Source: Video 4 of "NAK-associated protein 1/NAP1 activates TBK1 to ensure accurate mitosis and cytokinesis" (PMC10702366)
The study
NAP1 is an adaptor protein that binds TBK1 and was previously described in innate immunity. The authors ask whether it has any role in cell division, using human cell lines in which NAP1 is knocked out, knocked down or rapidly degraded.

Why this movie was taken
It is one of several live recordings of the near-diploid human line DLD-1, in which endogenous NAP1 carries an FKBP12-F36V tag so that the ligand dTAGv-1 triggers its degradation. These cells are in the treated group: 1 µM dTAGv-1 from 1 h before imaging and throughout; a separate movie shows untreated cells. The population is asynchronous. H2B–mCherry (red) marks nuclei and chromatin; it was transfected transiently, so not every cell is red. Grey is transmitted light. Single panel, 40× objective, one image every 3 min; the printed clock (read as h:min) runs from 00:00 to 03:45. No scale bar.

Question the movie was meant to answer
How do cells proceed through mitosis and cytokinesis after NAP1 degradation is induced, and what becomes of them?

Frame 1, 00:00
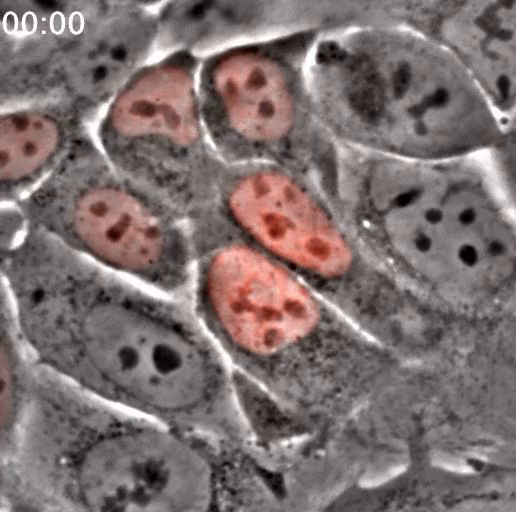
This is an asynchronous epithelial sheet of DLD-1 colorectal cancer cells, near-diploid and therefore useful for spotting division errors. To divide, each cell must condense its chromosomes, dissolve its nuclear envelope, attach the chromosomes to a bipolar spindle, separate the sisters, then constrict an actomyosin ring and sever the remaining bridge. In other work, active TBK1 appears at centrosomes during mitosis, so losing an adaptor that binds it could disturb the spindle, segregation or cytokinesis. Here dTAGv-1 bridges tagged NAP1 to the VHL ubiquitin ligase, sending it to the proteasome. After an hour NAP1 is probably much depleted, though nothing in the image reports its level.

The clearly visible cells are in interphase: H2B–mCherry fills smooth-edged nuclei, nucleoli stand out as dense bodies in both labelled and unlabelled cells, and no chromosomes are condensed into a plate. The two most strongly labelled nuclei lie side by side with part of a cell border between them, so they probably belong to neighbouring cells, perhaps sisters. The lower one has somewhat uneven chromatin around a paler patch, which could be a nuclear fold or early condensation; its persisting nucleoli and intact outline argue that it has not yet entered prometaphase.

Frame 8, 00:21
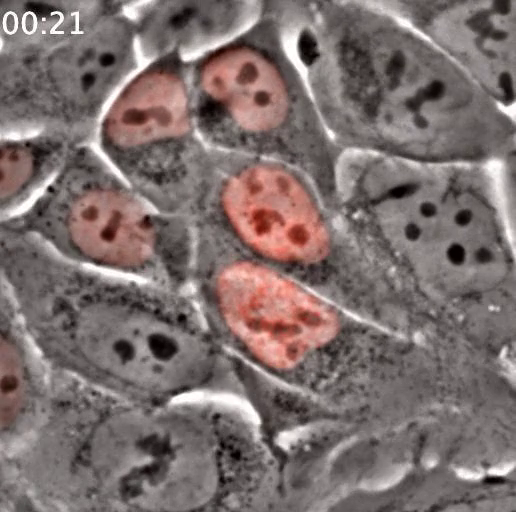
The lower strongly labelled cell is probably entering prophase. Its H2B–mCherry has changed from a fairly smooth fill with one paler patch to a coarser mottling across much of the nucleus, as expected when condensin and mitotic kinases begin compacting chromatin. Its nucleoli have become less distinct and more ragged, consistent with CDK1 shutting down ribosomal transcription. An indentation has also deepened on the side facing the granular cytoplasm. In other cells, dynein and centrosomal microtubules dent the envelope before it breaks, but ordinary cytoskeletal pressure could do the same here. The nuclear outline still holds, so this cell has not reached prometaphase, and the gradual change makes early condensation likelier than a simple fold.

Its strongly labelled neighbour has only drawn in its tapered end to become more oval, keeping clear nucleoli, so the two are not in step. The other clearly visible cells remain in interphase while their borders shift. Nothing yet shows an effect of NAP1 loss.

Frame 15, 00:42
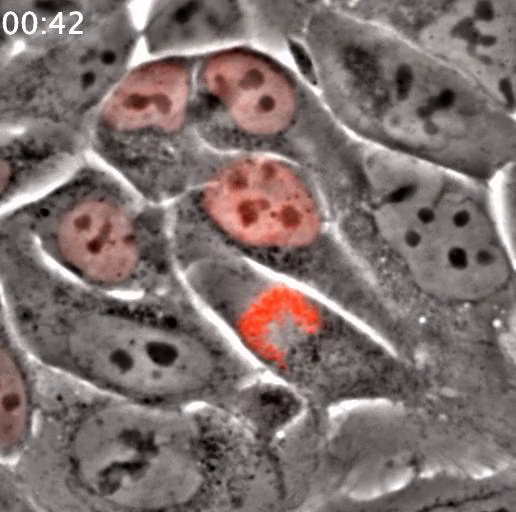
The lower strongly labelled cell has entered mitosis, which confirms the prophase reading. Its chromatin coarsened until 00:30 inside a still smooth outline. At 00:33 the chromosomes stood apart as separate threads, the margin was ragged and the nucleoli had gone, and by 00:36 the chromosomes had drawn into a compact horseshoe. The envelope therefore probably broke down around 00:33, within about three minutes, as expected once CDK1 disassembles lamina and pores.

The horseshoe opens toward the granular cytoplasm, on the side where the nucleus was indented. This makes centrosomes a likelier cause of that dent: microtubules growing from there would capture chromosomes and wrap them around a forming spindle, seen as the chromatin-free hollow. The chromosomes have since shifted that way, leaving organelle-poor cytoplasm behind, probably mostly former nuclear space.

This prometaphase arrangement is normal before a plate forms, and about nine minutes is too early to call a delay or NAP1 defect. The cell is still elongated, so rounding is limited. Its strongly labelled neighbour remains in interphase, nucleoli intact.

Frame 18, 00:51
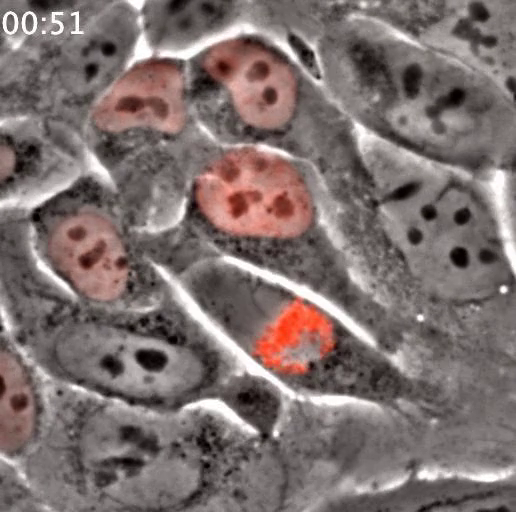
The dividing cell is still in prometaphase, gathering its chromosomes around the forming spindle. The arms of the H2B–mCherry horseshoe have curled inward, so the chromatin-free hollow is now more nearly enclosed. In other human cells, chromosomes often form such a ring around the early spindle, which exposes kinetochores to many microtubules before they biorient. The hollow is therefore probably the spindle's interior, though tubulin is unlabelled and a monopolar arrangement could look similar. No metaphase plate has formed.

The whole array has crept further toward the granular cytoplasm, probably pulled by dynein and astral microtubules. Organelles have still not refilled the clear zone behind it, where a thin, dark, curved strand persists from 00:45, possibly a remnant of nuclear envelope or ER membrane.

At roughly 15–20 minutes after envelope breakdown, this pace does not establish a NAP1 defect. The cell remains elongated, while its strongly labelled neighbour stays in interphase.

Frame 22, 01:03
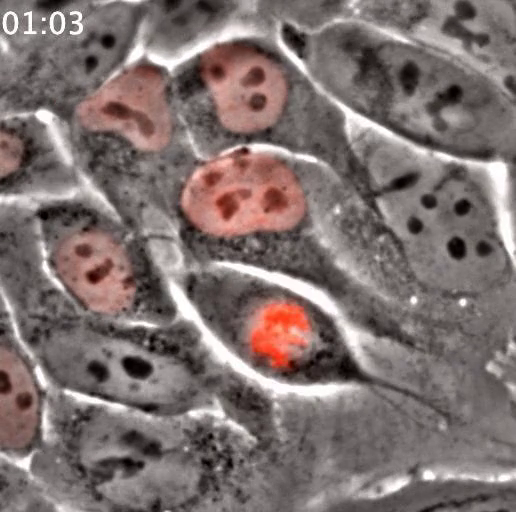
The dividing cell is now rounding up and still in prometaphase. Between 00:54 and 01:03 its tapered end pulled in and its body became shorter and broader, with a brighter phase halo suggesting greater thickness. Thin strands trailing from that end are probably retraction fibres, left where focal adhesions let go but some attachment remained. In other cells, RhoA-driven cortical tension and osmotic swelling power this rounding and make room for the spindle.

The chromosomes have closed in on the hollow, turning the horseshoe into a compact, lumpy mass with only a small notch. This fits continuing congression, although a tilted spindle or the changing focus of a thicker cell could also hide the hollow. The clear zone has shrunk and its curved strand has faded, so cytoplasm is probably mixing again.

About half an hour after envelope breakdown, no distinct plate is visible. That may be slow, but a plate viewed obliquely could be missed, so a NAP1 effect remains unproven.

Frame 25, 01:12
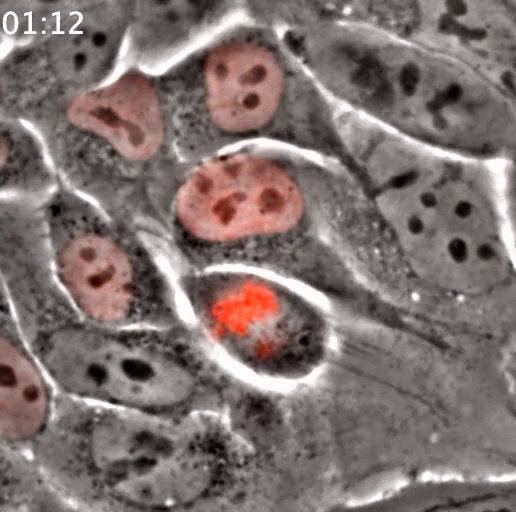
The dividing cell is still in prometaphase, and its chromosomes now look incompletely aligned. Between 01:03 and 01:06 most of them swung away from the granular cytoplasm and then gathered into a thick, ragged band roughly across the cell's long axis, as if a plate were starting to form. A small, dimmer cluster stayed behind, separated by a pale, organelle-poor zone that is probably spindle, and by 01:12 another lump protrudes toward the cortex. The cluster is too small to be a separated sister set, so this is not normal anaphase. It may be chromosomes near a pole awaiting CENP-E-driven congression, though part of a tilted ring leaving focus could look similar. The reopened gap suggests the hollow at 01:03 was hidden rather than closed by congression.

The cell finished withdrawing its tapered end by about 01:09, leaving several retraction fibres. About 40 minutes after envelope breakdown, unattached kinetochores would keep the checkpoint active. This fits an alignment problem after NAP1 loss, but one cell cannot establish the cause.

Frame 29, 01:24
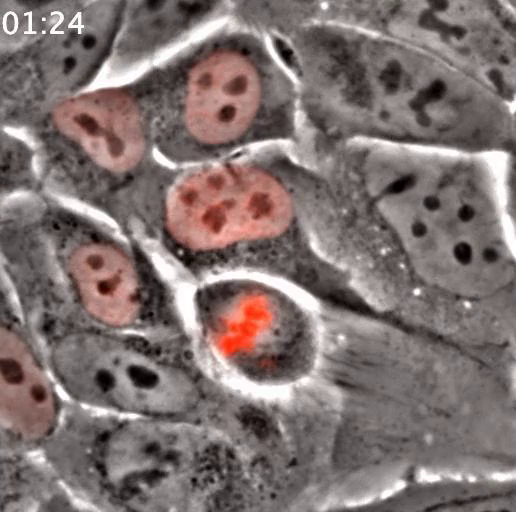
The dividing cell is now building a metaphase plate, but at least one chromosome has probably been left behind. By 01:18 its thick chromosome mass had narrowed and turned into an oblique band across the cell's long axis, taking in the lump that had protruded toward the cortex. This is what biorientation should produce as opposing kinetochore fibres pull sisters toward the equator. The separate cluster shrank to a small spot by 01:15, so some chromosomes may have joined the plate, though others could simply have left focus. A faint spot remains on the far side of the pale, organelle-poor spindle zone, near the presumed pole. Its persistence while the band tightened favours uncongressed chromosomes over part of a tilted ring.

The band stays ragged and unsplit about 50 minutes after envelope breakdown. Even one unattached kinetochore can sustain Mad2-dependent inhibition of APC/C, so the checkpoint is probably holding back anaphase. The cell has also rounded further. Slow, incomplete congression fits a spindle problem after NAP1 loss, but does not prove one.

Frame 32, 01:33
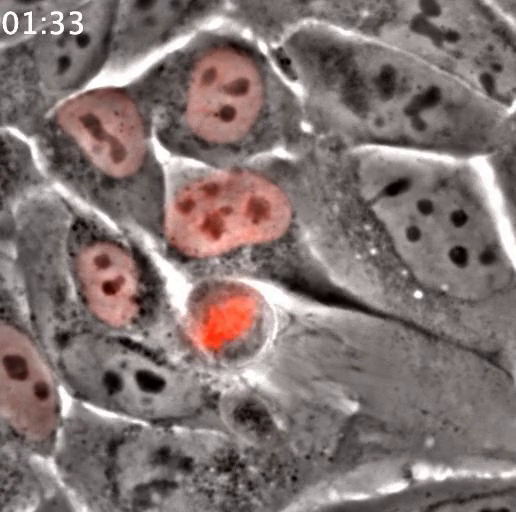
The dividing cell has reached near-complete mitotic rounding but is still held before anaphase. From 01:27 its outer margin drew inward, leaving faint fibres to the substrate, and by 01:33 it was almost circular with a much smaller footprint. RhoA-driven cortical tension working against osmotic pressure probably makes it taller as it narrows, giving the spindle more room, though height is not measured.

Its chromosomes have changed from an oblique, fairly narrow band into a broader, softer-edged mass by 01:27, with no two separating sets. The plate has probably tilted with the spindle as the cell rounded, and the taller cell has carried part of it out of focus; partial loss of alignment would look similar. The polar spot is no longer visible from 01:27, so that chromosome may have congressed or simply left focus.

Nearly an hour after envelope breakdown, this fits prolonged checkpoint activity. The delay looks more convincing, but NAP1 loss as its cause still needs the untreated cells. The strongly labelled neighbour remains in interphase.

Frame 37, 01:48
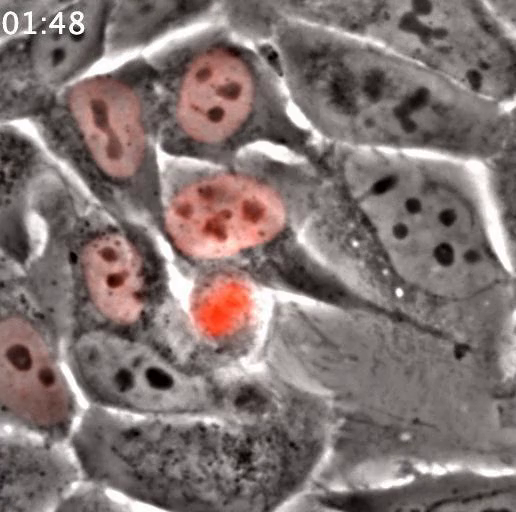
The dividing cell is still held before anaphase, about 75 minutes after envelope breakdown, so the checkpoint is probably still restraining APC/C. Its chromosomes drew into a somewhat narrower, oblique band by 01:42–01:45, then looked rounder and softer at 01:48, without two sets moving apart. The band's brief return favours a plate that tilts or leaves focus over lasting loss of alignment, though individual uncongressed chromosomes could be hidden. The cell stays round as its outline blurs and its halo thickens, consistent with its rising above the sheet.

The large unlabelled cell nearby is probably entering mitosis too. Its nuclear outline and dark nucleoli were still visible at 01:39, faded at 01:42 and were gone by 01:45, replaced by scattered dark specks and short threads, while its margin became sharper. Nucleolar and envelope disassembly with edge retraction would produce this. Without H2B–mCherry, organelles moving over the nucleus remain an alternative.

A thin process beside the dividing cell has retracted, ending in a small dark knob, probably as its distal adhesions released. The strongly labelled neighbour remains in interphase.

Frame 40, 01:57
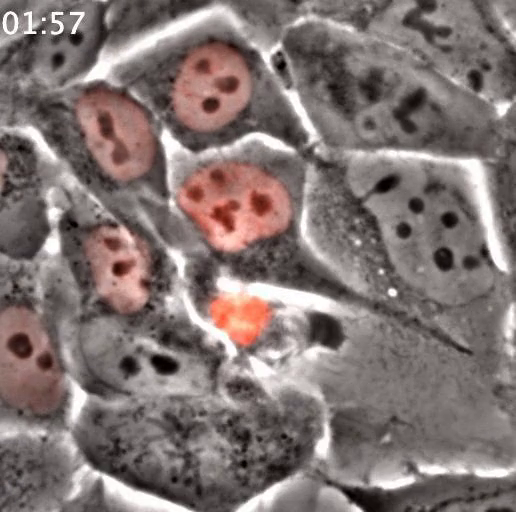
The dividing cell has abruptly lost its round mitotic shape, about 80 minutes after envelope breakdown, without producing two clearly separated chromosome sets. A smooth, organelle-poor protrusion appeared beside it by 01:51 and enlarged through 01:57. It is probably a bleb, where actomyosin pressure drives cytoplasm into a weakly anchored stretch of cortex, although its connection to the cell is hidden. From 01:54 the round outline broke up, and the cytoplasm became crumpled and refractile.

H2B–mCherry showed a brighter band with a dimmer mass beside it at 01:54, then a three-lobed mass with a paler centre. This could be disordered anaphase, perhaps on a multipolar spindle, with lagging chromosomes or sets overlapping in depth. Mitotic exit without segregation, or early cell death with caspase-driven blebbing, would also fit. No cleavage furrow or nuclear fragmentation is clear, so the checkpoint may have been satisfied, slipped or still be active. In the untreated cell filmed for this study, sisters parted about 27 minutes after breakdown, so this cell is about three times slower, though one control sets no range.

The large unlabelled cell is probably in prometaphase: no nuclear outline or nucleoli have returned, and by 01:57 dark clumps are starting to gather across its middle. Unlabelled organelles could still mimic this.

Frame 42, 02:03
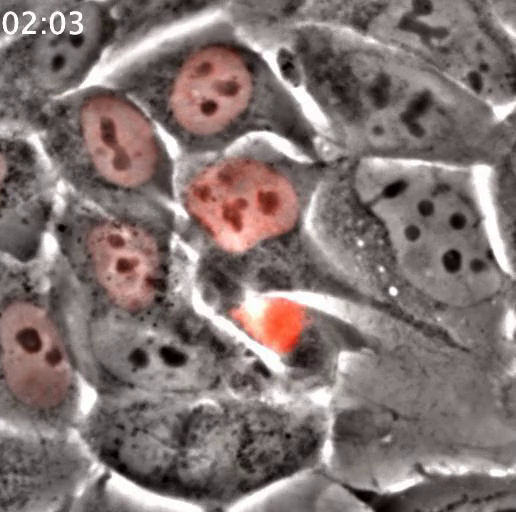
The dividing cell is now probably leaving mitosis and starting to respread, still without a clearly resolved pair of daughter nuclei. By 02:00 its three-lobed H2B–mCherry mass had become one dense, rounded lump with a fainter, blurred part beside it, and by 02:03 a compact wedge with a tapered tail. Two sister sets overlapping in depth, one out of focus, could look like this. So could a single unsegregated set after checkpoint slippage, or a bridge between sets.

The smooth protrusion faded and flattened by 02:00, and a dark, tapering process now occupies its place. It was thus probably a transient bleb, which actomyosin reassembled at its cortex can retract, although a folded-over lamella is possible. Falling CDK1 activity would let adhesions re-form and the cell spread. The crumpled cytoplasm has also smoothed, and the chromatin has not fragmented, which weakens the case for apoptosis without excluding it.

No cleavage furrow is visible, so cytokinesis is unproven. The strongly labelled neighbour remains in interphase.

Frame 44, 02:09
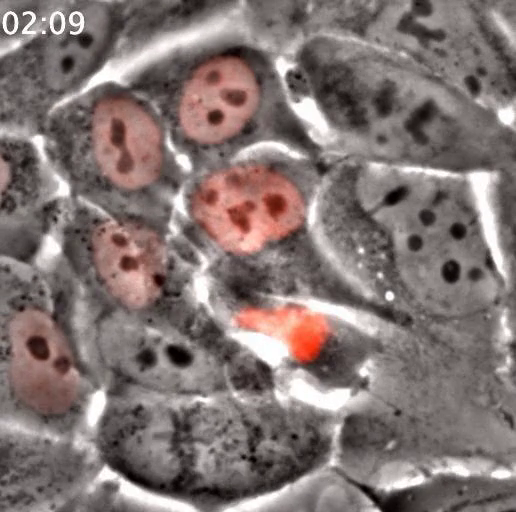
The dividing cell keeps respreading, and its chromatin is being drawn out rather than resolving into two nuclei. Its dark cytoplasm widens steadily on the side of the dense H2B–mCherry wedge, as expected when falling CDK1 activity lets adhesions re-form. Meanwhile the tapered tail lengthens into a paler arm, still joined to the wedge at 02:09. This could be an anaphase chromatin bridge or lagging chromosomes leading to a second, out-of-focus set, or a single unsegregated mass deformed as the cell flattens. The cell edge indents beneath the arm, so a one-sided cleavage furrow is possible, but no second daughter is distinguishable. Chromatin remains unfragmented, which still argues against apoptosis.

The large unlabelled cell appears to have assembled a metaphase plate. The dark clumps across its middle have gathered into a narrower band by 02:06, flanked by paler zones with fine perpendicular streaks that resemble a spindle. That is roughly 20 minutes after its nuclear outline vanished, so its chromosomes probably aligned faster than the labelled cell's. Without H2B–mCherry, organelles lined up between pale lobes could look similar.

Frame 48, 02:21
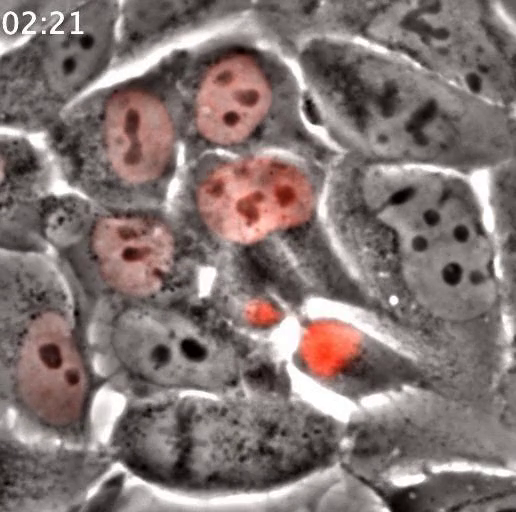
The dividing cell has now separated its chromatin into two very unequal bodies, probably as a cleavage furrow closed between them. The H2B–mCherry arm pinched to a pale bridge by 02:12 and a thread by 02:15; from 02:18 no link can be followed, and both ends then rounded up. A bright, constricted gap now lies between them, and the larger body sits in a cell that is still spreading away from it. This makes a single undivided mass unlikely and favours a chromatin bridge that was pulled apart, resolved or cut. However, the gap's glare is saturated and would hide a thin strand.

The smaller body has roughly a quarter to a third of the larger one's area and only about a fifth of its summed H2B–mCherry signal. In the untreated cell filmed for this study, sister signals stayed within about a tenth of each other after they had reshaped, even while one nucleus looked much smaller. A set merely seen edge-on therefore explains this poorly. Grossly unequal segregation is likelier, as expected after poor congression, although signal lost out of focus could exaggerate it. Neither the smaller body's cell outline nor abscission is clear.

In the large unlabelled cell, the dark band persists and has become straighter and narrower between pale zones, strengthening the metaphase reading.

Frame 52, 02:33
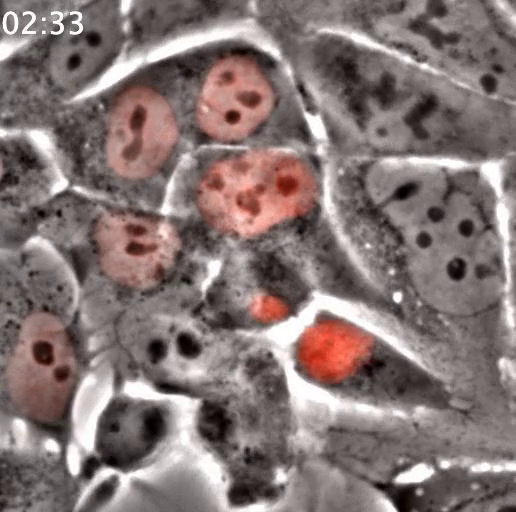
The large unlabelled cell has gone from metaphase through anaphase into cleavage, confirming the plate reading. Its ragged plate held until 02:27, then split by 02:30 into two facing dark bands with a paler midzone, as expected once APC/C frees separase to cut cohesin. By 02:33 a deep cleft separates two bodies, each with a dark chromatin-like mass near the cleft. RhoA, activated by Ect2 at the spindle midzone, probably drove this rapid constriction. The plate lay off-centre, so the furrow, placed by the spindle, leaves one rounded daughter apparently smaller than the other, which is irregular and granular. Chromosome alignment lasted at least 20 minutes, so the treated cells do not all stall; a thin intercellular bridge could persist unseen.

In the labelled pair, the larger H2B–mCherry body has grown and become mottled, and the smaller has enlarged slightly and paled, fitting chromatin decondensation and nuclear reassembly. Their size difference persists, making aneuploidy more plausible, though abscission remains unproven.

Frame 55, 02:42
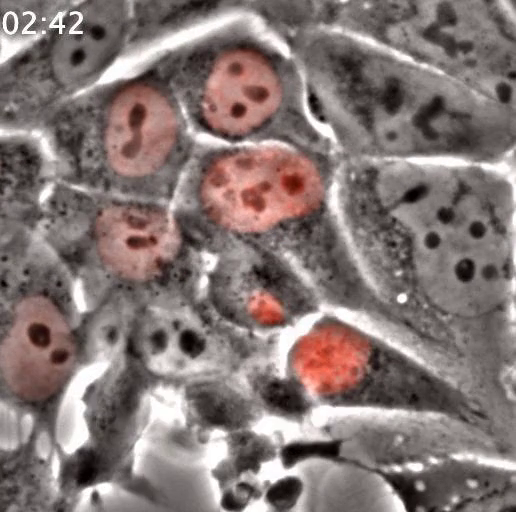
Both recently divided pairs are rebuilding interphase cells. In the labelled pair, the larger nucleus has rounded and its H2B–mCherry now surrounds many small dark spots, while a few appear in the smaller nucleus. These are probably nucleoli re-forming as CDK1 inactivation lets ribosomal transcription restart, though gaps between decondensing chromosomes could look similar. The smaller nucleus now sits in a clearer cell outline across the bright gap from its sister, which strengthens the case for cytokinesis; it has hardly grown, so the size asymmetry persists.

The unlabelled daughters lost their compact shapes quickly. One flattened from 02:36 into a long, ragged cell reaching up beside its neighbour, as expected when adhesions re-form. The other became lobed, and by 02:42 several dark bodies occupy its area. Vigorous blebbing during mitotic exit is likely, but early fragmentation is possible, and some bodies may belong to other cells; a small dark cell has lain beside the labelled cell since the start.

The border between the two paler labelled nuclei on the far side of the strongly labelled neighbour, clear early on and faint in between, is distinct again, so they have probably remained in separate cells.

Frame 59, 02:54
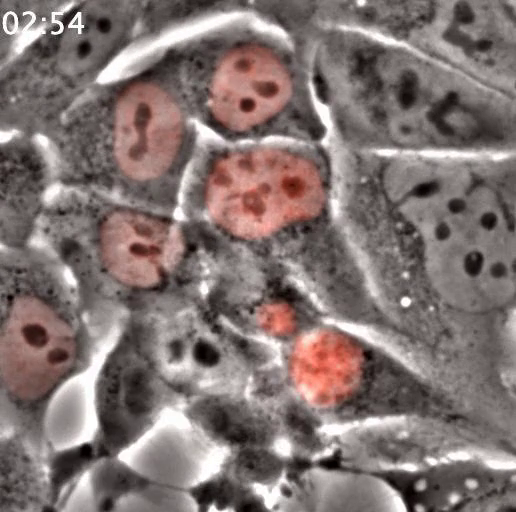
The unequal labelled pair keeps rebuilding interphase nuclei, but whether it remains two cells is now less certain. The smaller nucleus changed from a wedge to a near-circle by 02:48 and paled further, while the larger became rounder and more coarsely mottled. This is expected as nuclear import swells re-formed envelopes and chromatin decondenses, and the size difference persists. Dark granules have gathered beside the smaller nucleus on the side away from its sister, probably organelles clustering around a centrosome.

The two nuclei have drawn together until they nearly touch, and the bright border between them has narrowed and is interrupted there by 02:54. Flattening sisters often re-form a close, low-contrast junction, but furrow regression around a persistent bridge would make one binucleate cell; this weakens the 02:42 case for completed cytokinesis.

The dark bodies among the unlabelled daughters have broadened and paled rather than shrinking, favouring blebbing and respreading over fragmentation, though ownership remains unclear.

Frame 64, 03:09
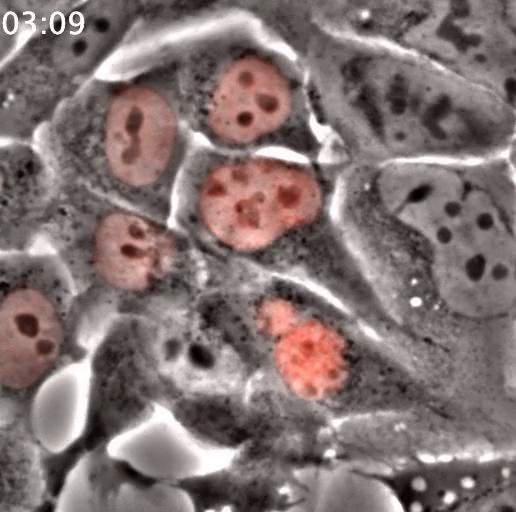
The unequal labelled pair now looks like one binucleate cell whose cleavage furrow has regressed. The bright border leading in between the two nuclei thinned by 02:57 and was gone by 03:00. The nuclei then came into contact, and a single continuous border now runs past both, separating them from the cell above, while granular cytoplasm surrounds both without a visible break. The 02:42 case for completed cytokinesis therefore now looks wrong, although a thin, low-contrast junction between overlapping sisters is still possible. Chromatin trapped in the midzone, or poor anchoring of the ring to the membrane, could have let the furrow reopen about 45 minutes after it closed in. Such a cell would keep roughly both daughters' chromosomes, unevenly packaged.

Nuclear rebuilding continues regardless: the larger nucleus has fewer, larger dark spots, probably fusing nucleoli, and the smaller has broadened and become lobed against it.

The unlabelled daughters keep flattening, with no fragmentation visible.

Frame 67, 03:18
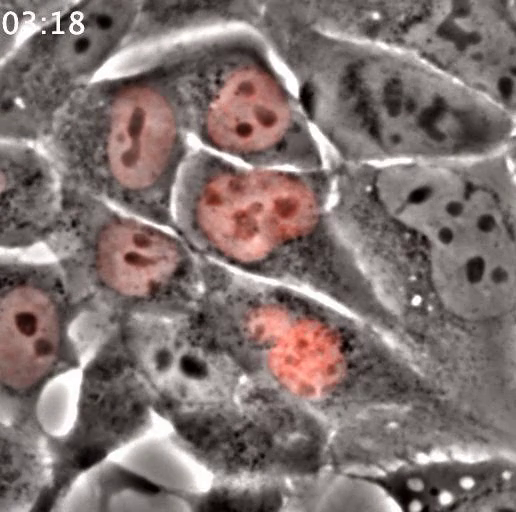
The labelled cell is settling into interphase with its two unequal nuclei in one continuous cytoplasm. No border has reappeared between them over nine more minutes, which supports furrow regression over a momentarily hidden junction. The smaller nucleus has widened and its paler H2B–mCherry now surrounds a distinct dark spot, probably a nucleolus, so it too seems to be importing protein and resuming ribosomal transcription. It presses more broadly against the larger nucleus, and their chromatin signals meet. They may simply overlap, but a persistent chromatin bridge enclosed by shared envelope would also give this lobed shape.

The unlabelled daughters' area keeps flattening: granules in the dark cytoplasm are sharper, and the bright, apparently cell-free gaps beside it have narrowed, as expected from renewed adhesion and lamellar spreading. The pale nucleus beside them, with two large, smooth nucleoli, belongs to an unlabelled interphase neighbour that has kept the same two nucleoli since the start. It is not a newly formed daughter nucleus, and the daughters' own nuclei are still hard to make out in the dark cytoplasm.

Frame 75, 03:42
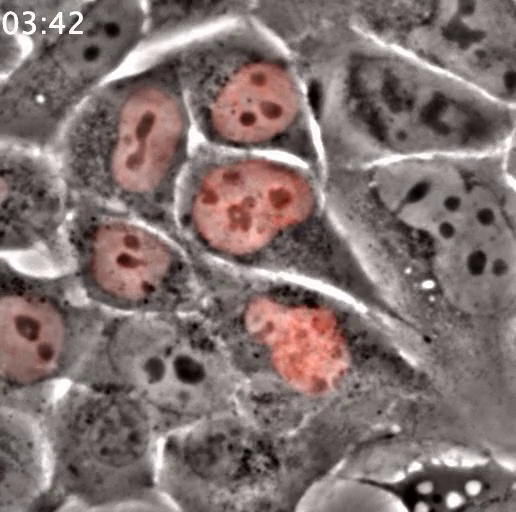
The unlabelled division now looks as if it produced two separate, mononucleate daughters. As the dark, granular cells next to the labelled one flattened, a round nucleus became clear in each from about 03:27–03:30, mottled with many small dark spots. These are probably nucleoli re-forming, as expected in early G1 about an hour after anaphase. The bright gap between the cells shrank steadily and was gone by 03:39, leaving a thin border between them, as their lamellae spread together and probably began rebuilding junctions. A residual bridge could be hidden. The two-nucleolus neighbour beside them stays in interphase.

The labelled cell has still formed no border between its nuclei. Its smaller nucleus has broadened and joins the larger along a wider front, giving one lobed outline, so persistent chromatin continuity or simple overlap both remain possible. Failed cytokinesis here beside apparent success in another treated cell suggests that any effect of NAP1 loss is only partly penetrant; many more treated and untreated divisions would be needed to show one.

